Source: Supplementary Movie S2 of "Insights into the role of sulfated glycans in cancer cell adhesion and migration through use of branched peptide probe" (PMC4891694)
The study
The authors use NT4, a four-branched synthetic peptide carrying the neurotensin sequence and previously reported to bind sulfated glycosaminoglycans and LRP receptors, to ask what these surface molecules do in adhesion and migration of PANC-1 human pancreatic adenocarcinoma cells.

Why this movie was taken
It belongs to the time-lapse wound healing experiments. Cells are grown to confluence on both sides of a silicone insert, which is removed to leave a cell-free gap about 500 µm wide. Wells are filmed with or without NT4 (10 µM in the tracking experiments). The caption does not give the condition; from file order this is probably an NT4-treated well, but this, the coating (plastic, collagen IV or fibronectin) and whether Matrigel was added are unsure. Single panel, transmitted light, 10x live-imaging system, no fluorescent marker. The methods give one image every 10 min for 22 h (every 7.5 min for 42 h with Matrigel); no clock or scale bar is visible in the frames supplied.

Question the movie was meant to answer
How do the cells on either side of the gap behave over time, in shape, protrusions, movement and occupation of the gap?

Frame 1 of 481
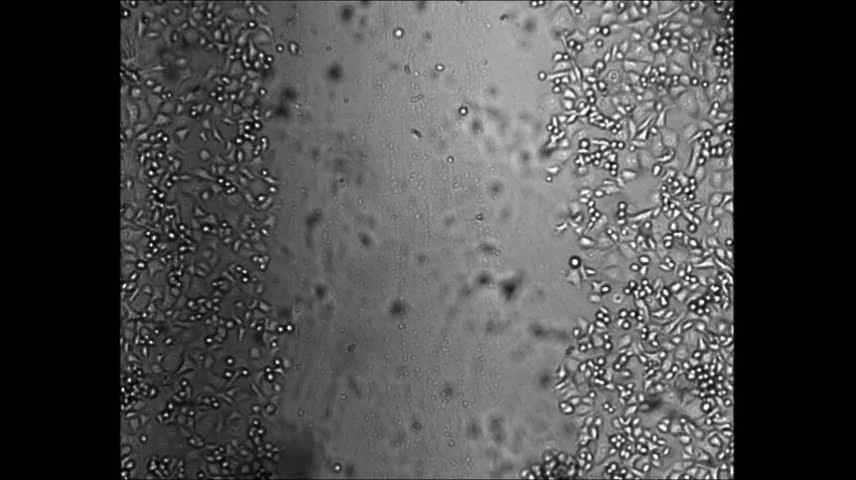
PANC-1 cells are human pancreatic carcinoma cells with mixed epithelial and mesenchymal traits. They grip matrix through integrins, and sulfated glycosaminoglycans on surface proteoglycans such as syndecans help by binding matrix proteins and growth factors. Next to open space, such cells normally polarise: Rac- and Arp2/3-driven actin pushes out a lamellipodium, new adhesions hold it, and actomyosin pulls the rear forward. NT4 binds sulfated glycans and LRP receptors, so if it is present here (probable, not certain), the experiment asks whether occupying those sites changes adhesion, protrusion and directed migration into the gap.

At the start, two populations face a gap that is essentially free of attached cells, with only a few small round bodies in it, probably loose cells or debris. The fronts still roughly follow the insert's straight walls, and few cells extend broad protrusions into the space, so invasion has hardly begun. Adhesion is uneven behind the fronts: thin, flat, well-spread cells lie among spindle-shaped cells and many compact, refractile round ones, often clustered. The round cells are probably weakly attached, with some perhaps dividing or dying; one frame cannot separate these. Bare patches between cells show that the sheets are not fully confluent, so many cells already have free edges away from the gap.

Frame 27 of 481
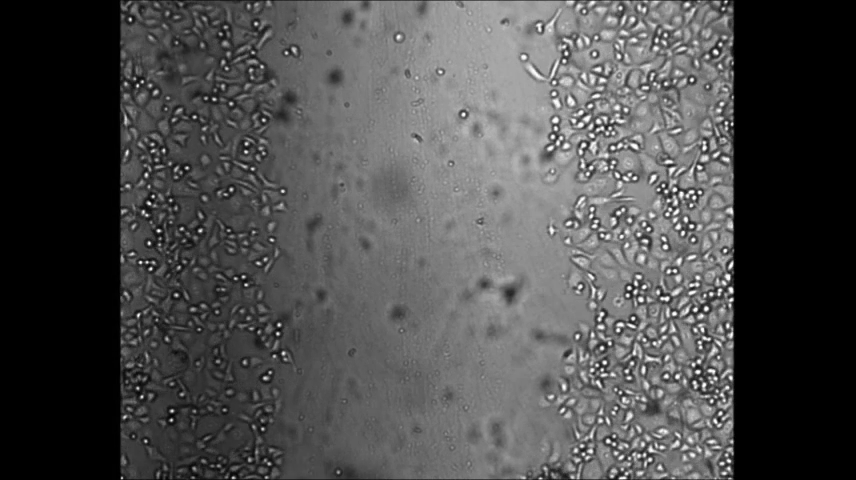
The cells at both margins are starting to explore the open space as individuals rather than as a sheet. On the better-lit side, near the upper margin, elongated cells now reach into the gap, and lower down a small spindle-shaped cell sits just ahead of its neighbours, then becomes a compact, short-armed body. On the opposite side spindle cells poke out only slightly. This fits early actin-driven protrusion and polarisation with weak cell-cell cohesion, though the molecules are not visible.

Behind the fronts, cells rearrange: some near the margin become elongated or flatter, while many stay round and clustered, so adhesion remains uneven. The round bodies within the gap hardly move, which favours debris or inactive cells. The gap has not narrowed measurably, so this probing is not yet advance. The movie holds each image for about ten frames and advances in jumps, so speeds cannot be read from frame counts, and no effect of NT4 can be judged without a control.

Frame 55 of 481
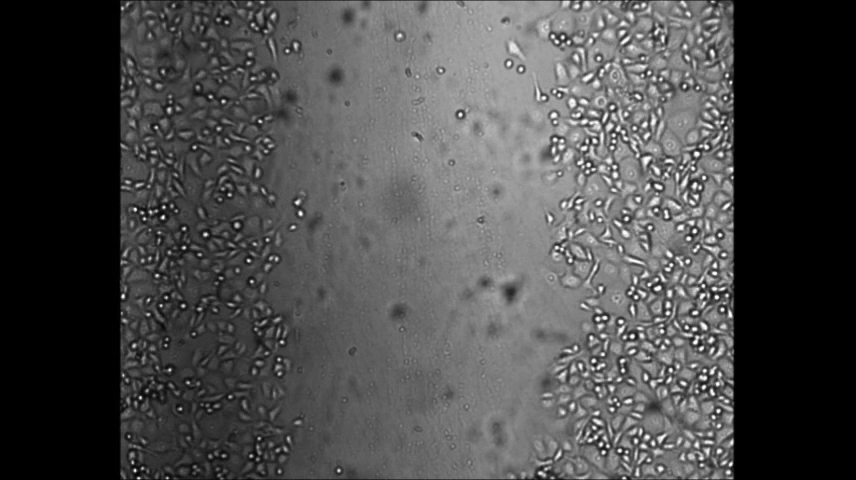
Single cells are now taking up polarised, migratory shapes at the edges, but neither population advances as a sheet. Near the upper margin of the better-lit side, what is probably the same elongated cell widens into a fan with a narrow tail pointing back toward its neighbours, as expected when a lamellipodium leads and the rear is still held. It then sits ahead of the margin beside two round bodies. These could be rounded cells or a recent division, but no division is seen. A slender cell also stretches out behind it. On the opposite side, a few compact cells now sit just beyond the front, while the small short-armed cell seen earlier barely advances.

Behind the better-lit front, tight groups of round cells loosen and more cells look elongated or flat, which suggests continuing adhesion and local shuffling. Much of this motility is not directed into the gap, which is only slightly narrower. Limited cohesion or weak traction could both explain this.

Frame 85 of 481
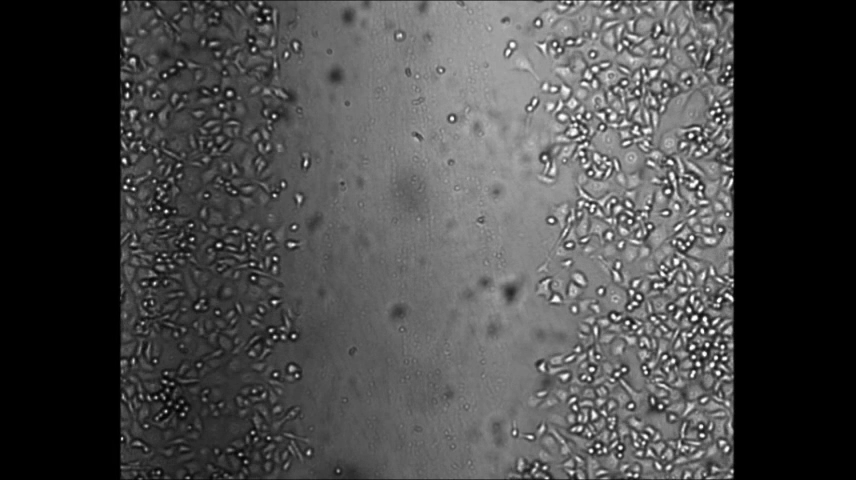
The cells at the margins keep extending protrusions, but little of this becomes sustained travel into the gap. The fan-shaped cell ahead of the better-lit front flattens and draws out a long tail toward its neighbours without net advance, so its earlier shape did not mark productive forward migration. Its rear is probably still anchored while its front grips too weakly to pull it free. The two round bodies shift around to its gap side, so they are probably loosely attached cells.

Midway along this front, a spindle cell stretches along the margin, ending in a spread foot that later thins, a sign of polarity poorly aligned with the gap. Slender cells low on both margins reach outward. On the opposite side, what is probably one of the compact cells that stood just ahead of the front leaves its neighbours and travels up along the edge for about four cell diameters. Sustained migration is therefore possible here, but it runs along the gap instead of across it.

Behind the better-lit front, compact cells regroup around persistent, broad, flat cells. Motility and clustering therefore coexist, and the gap remains largely open.

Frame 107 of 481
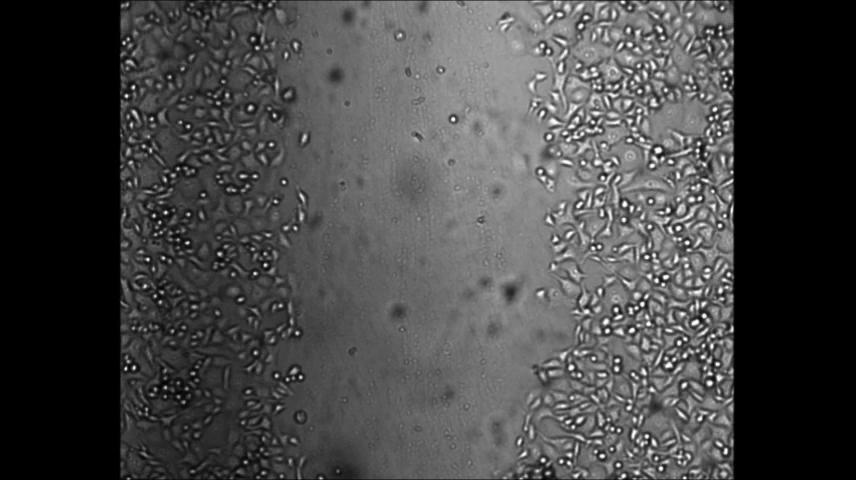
The cells let go of old attachments and make new ones, and while much of this turnover only reshapes the margins, both fronts have begun to creep inward. Near the top of the better-lit front, the fan-shaped cell loses its long tail and becomes a thin, rounded, flat cell with little net advance. Its rear has therefore released, so anchorage there was not the only brake; without clear polarity, its spreading probably pulls in no single direction. The two small bodies beside it shift and lengthen, which, if they are the same cells, makes them living cells rather than debris.

The long spindle midway along this front disappears, probably retracted, while angular, spread cells occupy the edge. On the opposite side, slender cells lie largely along the margin, the travelling cell goes a little farther up it, and the outward-reaching ones lower down are no longer evident.

Behind the better-lit front, a curved cluster of compact cells breaks up among broad, flat neighbours. Matrix grip is therefore dynamic, and the gap is now roughly a tenth narrower than at the start, with similar shares from the two sides. The advance is slow probably because few cells keep a direction, not because they cannot move.

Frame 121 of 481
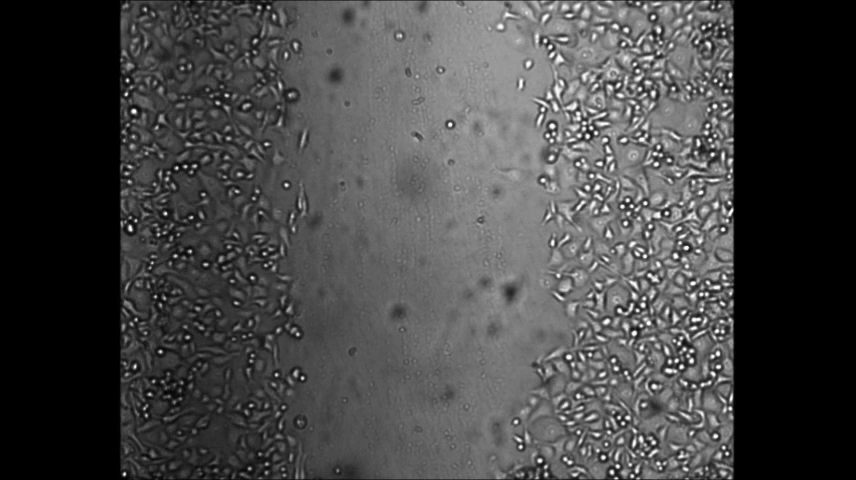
The cells keep remodelling their adhesions, and a few on the better-lit side now sit slightly farther into the gap, again as individuals. Near the top, two compact cells lie clear of the margin. Below them, a very thin, flat cell ahead of the front draws out a fine process into the gap; it probably grew from the faint spread body there before, so some cells can grip the bare substrate. Elsewhere the front gives ground: the isolated cell midway down is no longer in its forward position, and the elongated cells along the lower edge are partly replaced by compact ones.

On the opposite side, spindle cells lengthen along the margin instead of across it, perhaps guided by the edge or by traces left by the insert.

Behind the better-lit front, the long, broad-based cell loses its stretched shape, while round cells gather into new rosettes. Clustering is therefore reversible, probably reflecting cell-cell contact competing with weak matrix grip. The gap stays open.

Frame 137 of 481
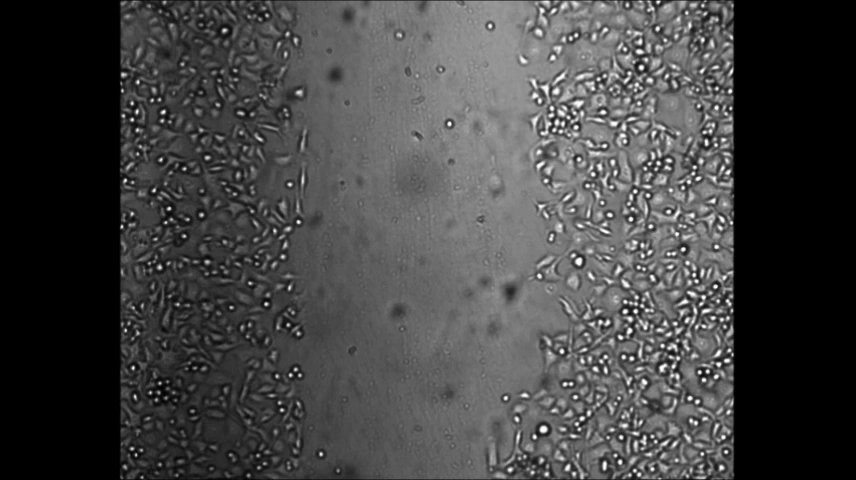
The cells hold the few forward positions they have gained mainly by changing shape. Ahead of the better-lit front, the thin flat cell narrows to a faint process, then appears as a compact, still-flat body slightly farther into the gap. If it is the same cell, it pulled in its extension without retreating, so protrusion, grip and retraction can briefly work together. Near the top, a bright cell rounds up and sits alone ahead of the margin, probably through loosened attachment. Midway down, spread cells reach outward and then give way to a branched cell beside a large, refractile round one, which may be entering mitosis or detaching.

On the opposite side, one spindle becomes very long and thin, still along the margin, while a compact cell higher up turns angular.

Just behind the better-lit front, compact cells gather tightly again, while cells just below arch around a flat area. The gap remains open.

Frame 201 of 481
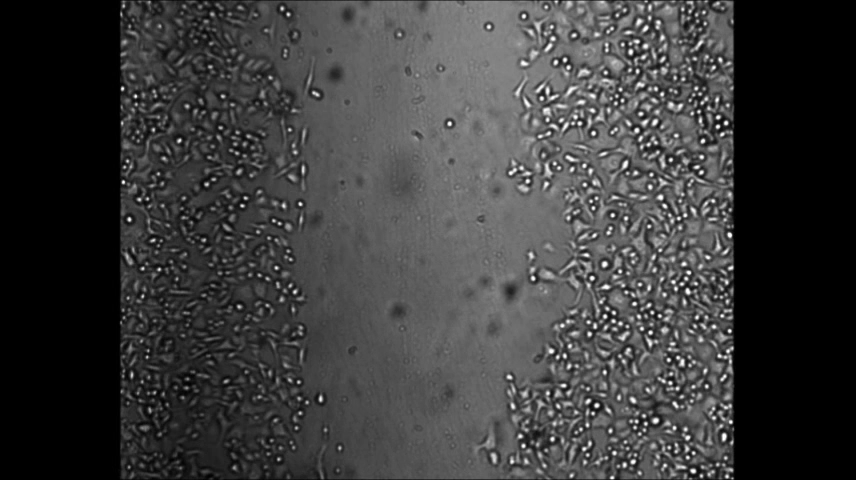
The better-lit population now pulls itself apart at its margin: some cells advance in small groups while their neighbours withdraw. Midway along, attached cells leave the edge and a bare bay opens. Above it, spread, angular cells first reach outward, then contract into a compact cluster that stays ahead of the front. Below it, a few cells remain as a loose outpost. Contraction and cell-cell contact probably overcome matrix grip here, so ground is lost as well as gained. The thin flat body well ahead of the front stays in place, now very faint, so this cell is probably holding its gain by spreading thinly. Lower down, a spread cell extends a pointed protrusion into the gap.

The large refractile cell beside the branched one gives way to two adjoining round bodies, so it was probably in mitosis. On the opposite side, near the lower end, a lone round cell clear of the front is likewise replaced by two, which then separate, another probable division in open space. A second bright oval cell also comes to stand clear of that lower margin, and a slender cell lies near it. A spindle and a bright oval cell move just past the upper margin, while other spindles still lie along the edge.

Behind the better-lit front, cells occupy a large bare patch, so motility also fills internal free space. Despite the bay, the gap is now about a fifth narrower than at the start.

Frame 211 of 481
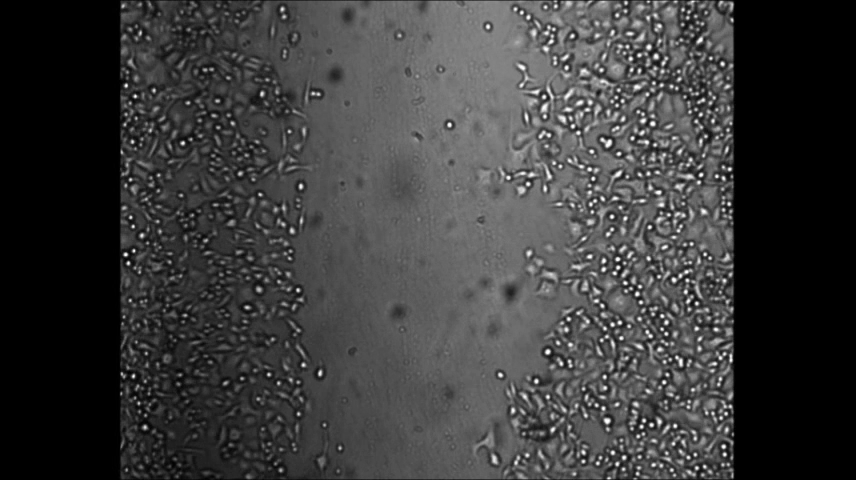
The cells of the forward groups respread after contracting, so their compaction was a reversible phase of adhesion. On the better-lit side, the tight cluster above the bay opens into elongated cells still joined in a short chain, which now points at the thin, flat cell already out in the gap. That cell broadens into an angular sheet, so it grips bare substrate well. A similar thin cell spreads just above. In the outpost below the bay, compact cells give way to flat, angular ones. Renewed actin-driven spreading on fresh matrix contacts is likely, with little net advance. This weakens my idea that contraction simply overcame grip there: the two seem to alternate.

The bay stays open, though a slender cell now points into it from its edge. On the opposite side, one cell midway up turns a process across the margin, while the slender cell near the bottom gathers into a compact body with a thin tail. The bright oval cell clear of the lower margin moves up along the edge by almost three cell diameters. The one near the top now appears as two adjoining round bodies, possibly a division, but mitosis itself is not resolved.

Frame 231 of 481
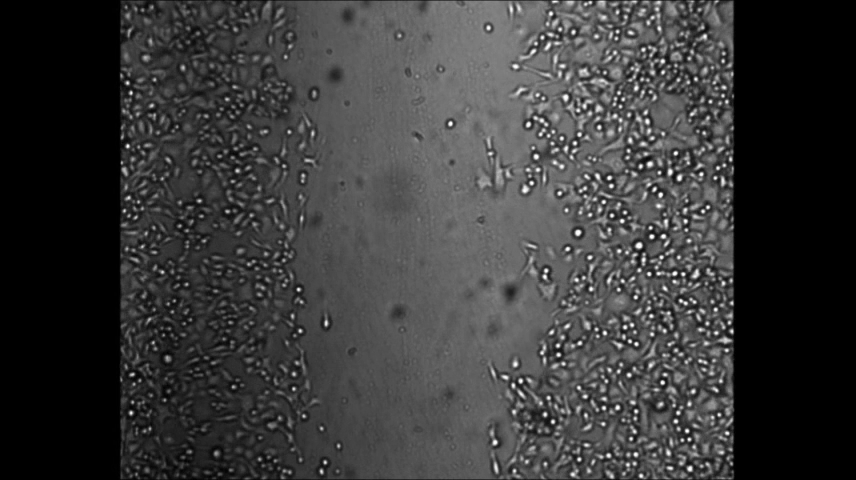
The forward group above the bay splits from the cells behind it. Its leading cells spread into angular, pointed shapes slightly farther into the gap, while those just behind round up, breaking the short chain. Local gain therefore probably reflects firm grip by a few leaders with weak cell-cell linkage, since followers are not pulled along. Below the bay, cells of the outpost stretch and thin without clear advance. The pointed cell near the bottom first draws in its protrusion, then elongated cells lie there along the margin. The bay remains open, and large refractile round cells appear beside and behind it, perhaps mitotic or detaching.

On the opposite side, the bright oval cell from the lower margin keeps travelling up the gap's edge, by five or six cell diameters in this interval, extending a thin process in its direction of travel. Persistence can thus exist without pointing across the gap. Higher up, a slender process crosses the margin and then shortens. The two adjoining round bodies near the top are replaced by one, weakening my division reading.

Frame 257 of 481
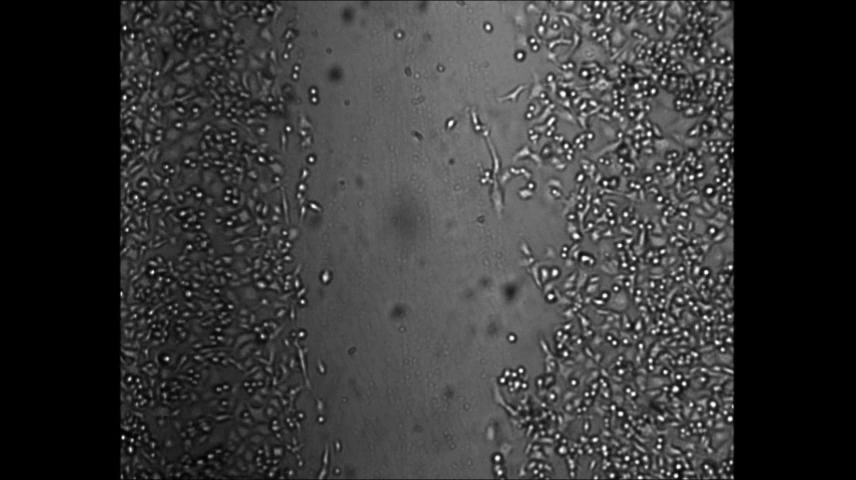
The forward group above the bay now stretches out along the gap rather than across it. Its angular cells draw into a long, end-to-end strand parallel to the margin, with only its upper tip slightly farther out. These cells clearly grip bare substrate and pull, but their polarity turns sideways, perhaps guided by contact with each other. Beside the strand, what is probably the thin, flat cell that had long stood ahead of the front rounds up brightly in place, then small adjoining bodies occupy its position. A well-spread cell that rounds without moving and is replaced by several bodies most likely divided, though cleavage is not resolved and fragmentation remains possible.

Near the bottom, elongated cells give way to a tight cluster of round ones, so grip is being lost there while it strengthens above. The bay persists. A round body inside the gap becomes oval and pointed, so it is probably a living cell, not debris as I suggested.

On the opposite side, the travelling oval cell continues along the edge and now has short processes at both ends. Near the top, one oval body is replaced by two, reviving the division reading, although two touching cells remain possible.

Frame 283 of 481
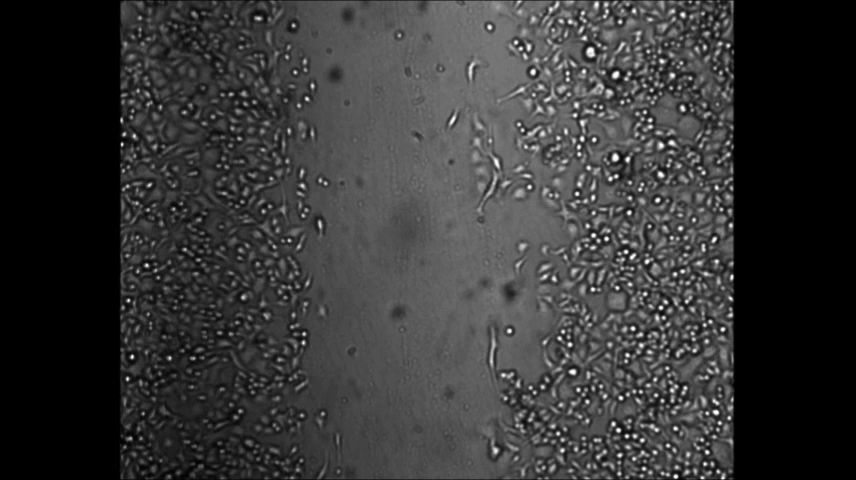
The forward cells now break into free-moving individuals, and the most persistent of them travel along the gap rather than across it. The strand above the bay loses its upper cell, which detaches and moves up the margin alone, so contact with the strand was not required for its sideways course. The cells left behind kink, and thin, flat areas spread on their gap-facing side where the small adjoining bodies were. That fits daughters respreading, without proving division.

Near the bottom, a spindle cell elongates beside the round cluster, then pulls ahead of it across the mouth of the bay while the cluster loosens. Some cells there thus regain grip and traction. The pointed cell within the gap lengthens almost in place, supporting its reading as alive.

On the opposite side, the oval cell keeps its course along the edge, then pauses. Behind the better-lit front, two large, very refractile round bodies appear, probably mitotic or detaching cells. The gap stays wide: motility is available, but poorly directed across it.

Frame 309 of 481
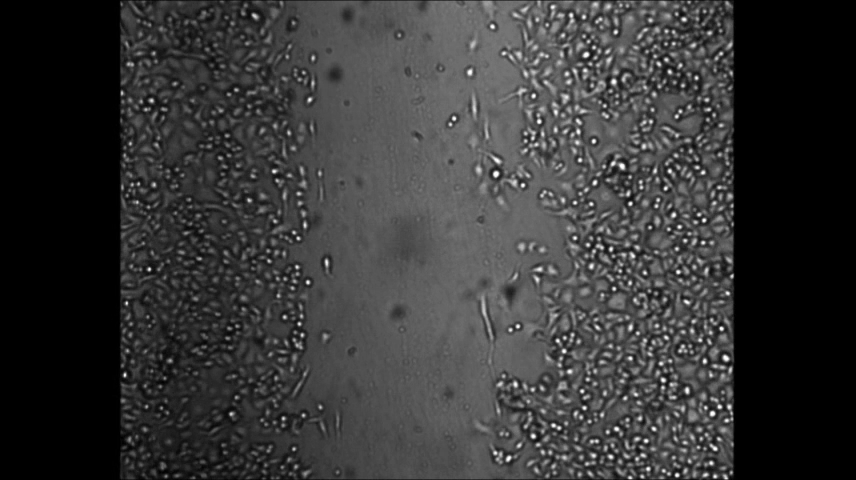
The forward cells go on moving separately along the gap, and some now appear to divide there. The spindle from the lower cluster travels up across the mouth of the bay, drawing out a very long, thin tail behind it. Its front therefore grips and pulls well while its rear releases slowly. The kinked strand above breaks up: its upper members stretch out and align along the margin, while one at the junction becomes a bright, round body, either in mitosis or losing grip.

The pointed cell within the gap and the single round body in the bay are each replaced by two adjoining bodies. For the pointed cell, rounding into a pair in place makes division likely, though no cleavage is resolved. Proliferation may thus add cells to open space without directed migration.

On the opposite side, the oval cell reverses and travels back down along the edge for about four cell diameters. It thus keeps to the line of the edge but not to one direction along it, so its front and rear can exchange, and little of its movement adds up. Behind the better-lit front, one large refractile body becomes two and then a compact cluster, suggesting division or aggregation. The gap remains wide.

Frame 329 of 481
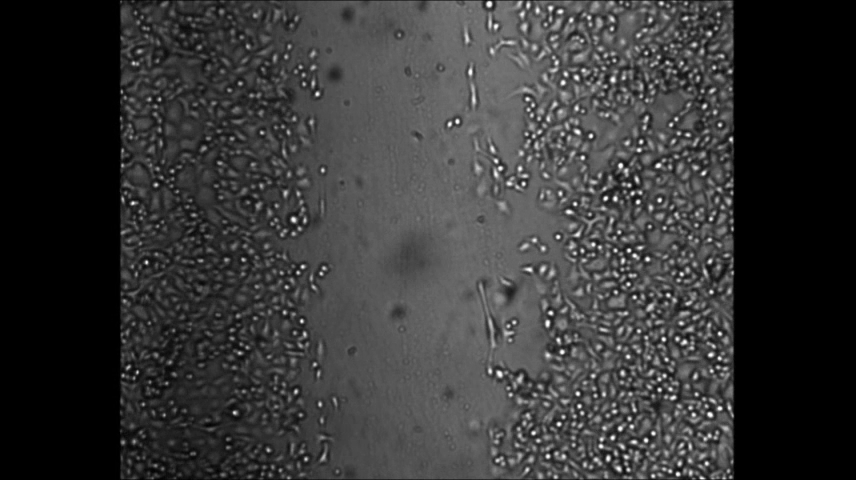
The cells that move along the gap also pause to round up, and one probably divides. On the opposite side, what is probably the travelling oval cell stops, becomes bright and round almost in place, and is then replaced by two adjoining bodies. That order favours mitosis, though cleavage is not resolved. The bright cell at the strand junction likewise gives way to elongated and small adjoining cells, by division or simple respreading. The pair within the gap stays round, so neither member has yet regained firm grip.

From the bay's edge, a cell stretches a thick process out to the pair there. The bridge then disappears, leaving a small group of compact bodies while the bay persists. Contact therefore did not sustain a collective advance, probably because traction or cohesion was too weak.

The long spindle across the bay's mouth barely advances as its tail shortens, suggesting late rear release. Above, elongated cells keep creeping along the margin, and the gap stays wide.

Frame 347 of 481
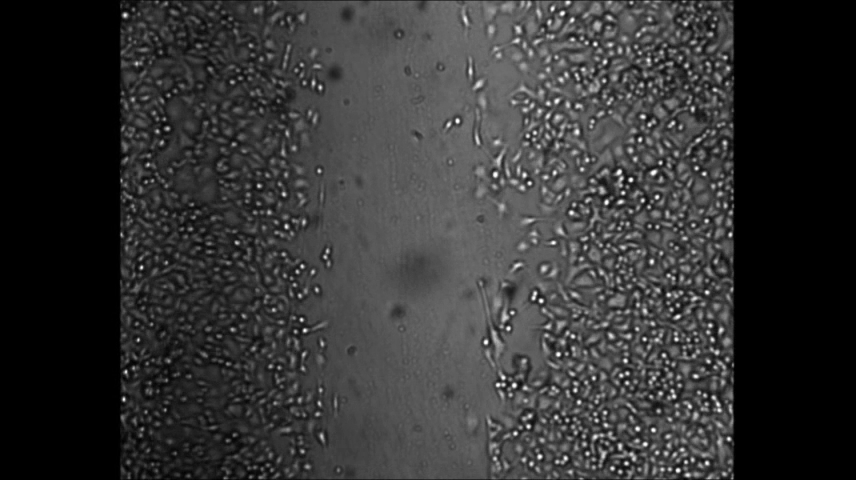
Cells around the bay are regaining grip and beginning to recolonise it, one by one. Along its upper edge, the small compact group spreads into flat, angular cells, and neighbours then extend narrow processes toward the gap. This points to renewed actin-driven protrusion and new matrix contacts, so the bay's substrate still supports adhesion. Lower in the bay, an elongated cell appears beside the long spindle, probably respread from the compact bodies there, while the bright cluster at the bay's lower edge stays round.

The long spindle's upper tip holds its position, so its earlier run along the gap has stalled despite continued adhesion. Above, slender cells still line up along the margin. One member of the pair inside the gap lengthens while the other stays round, supporting living, possibly daughter cells with uneven recovery of adhesion.

On the opposite side, one cell stretches a process across the margin, and the adjoining bodies that probably came from the travelling cell shift only slightly and remain compact. The central gap is still open: respreading is reclaiming lost ground more than closing it.

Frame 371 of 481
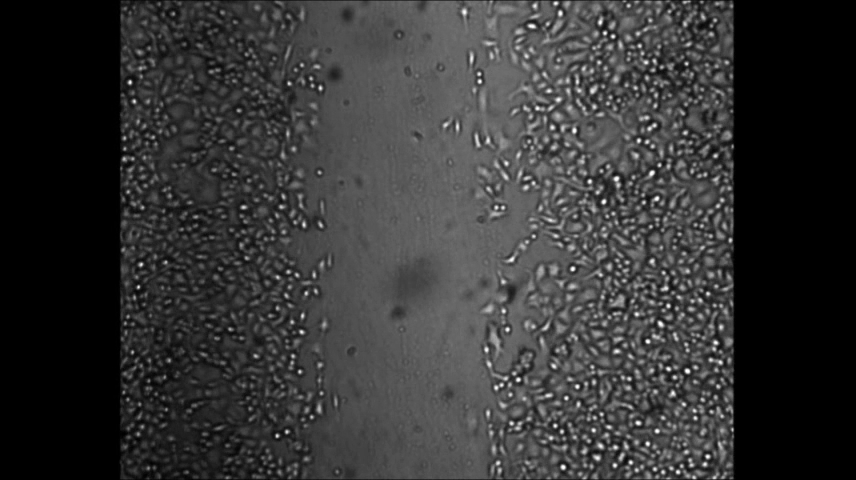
The cells around the bay continue to regain grip, and some appear to divide at the front. At the bay's upper edge, single cells line up end to end into a short chain running from the margin toward the gap, while broad, flat cells replace rounded ones farther in. Followers may be guided by neighbours' contacts, but the chain fills lost ground rather than crossing the gap.

Just above, a star-shaped cell rounds up brightly and is then replaced by two adjoining round bodies. This sequence makes mitosis likely; an elongated cell higher on the margin likewise gives way to a round pair. Both members of the pair inside the gap are now elongated, strengthening the case for daughters that respread.

The long spindle at the bay's mouth shortens into a broader body without advancing, probably because its extended end let go. On the opposite side, the adjoining bodies from the travelling cell elongate and separate, consistent with respreading daughters, while the process crossing the margin is withdrawn. The central gap is still open but about two fifths narrower than at the start, so small gains by individual cells, helped perhaps by divisions, have added up.

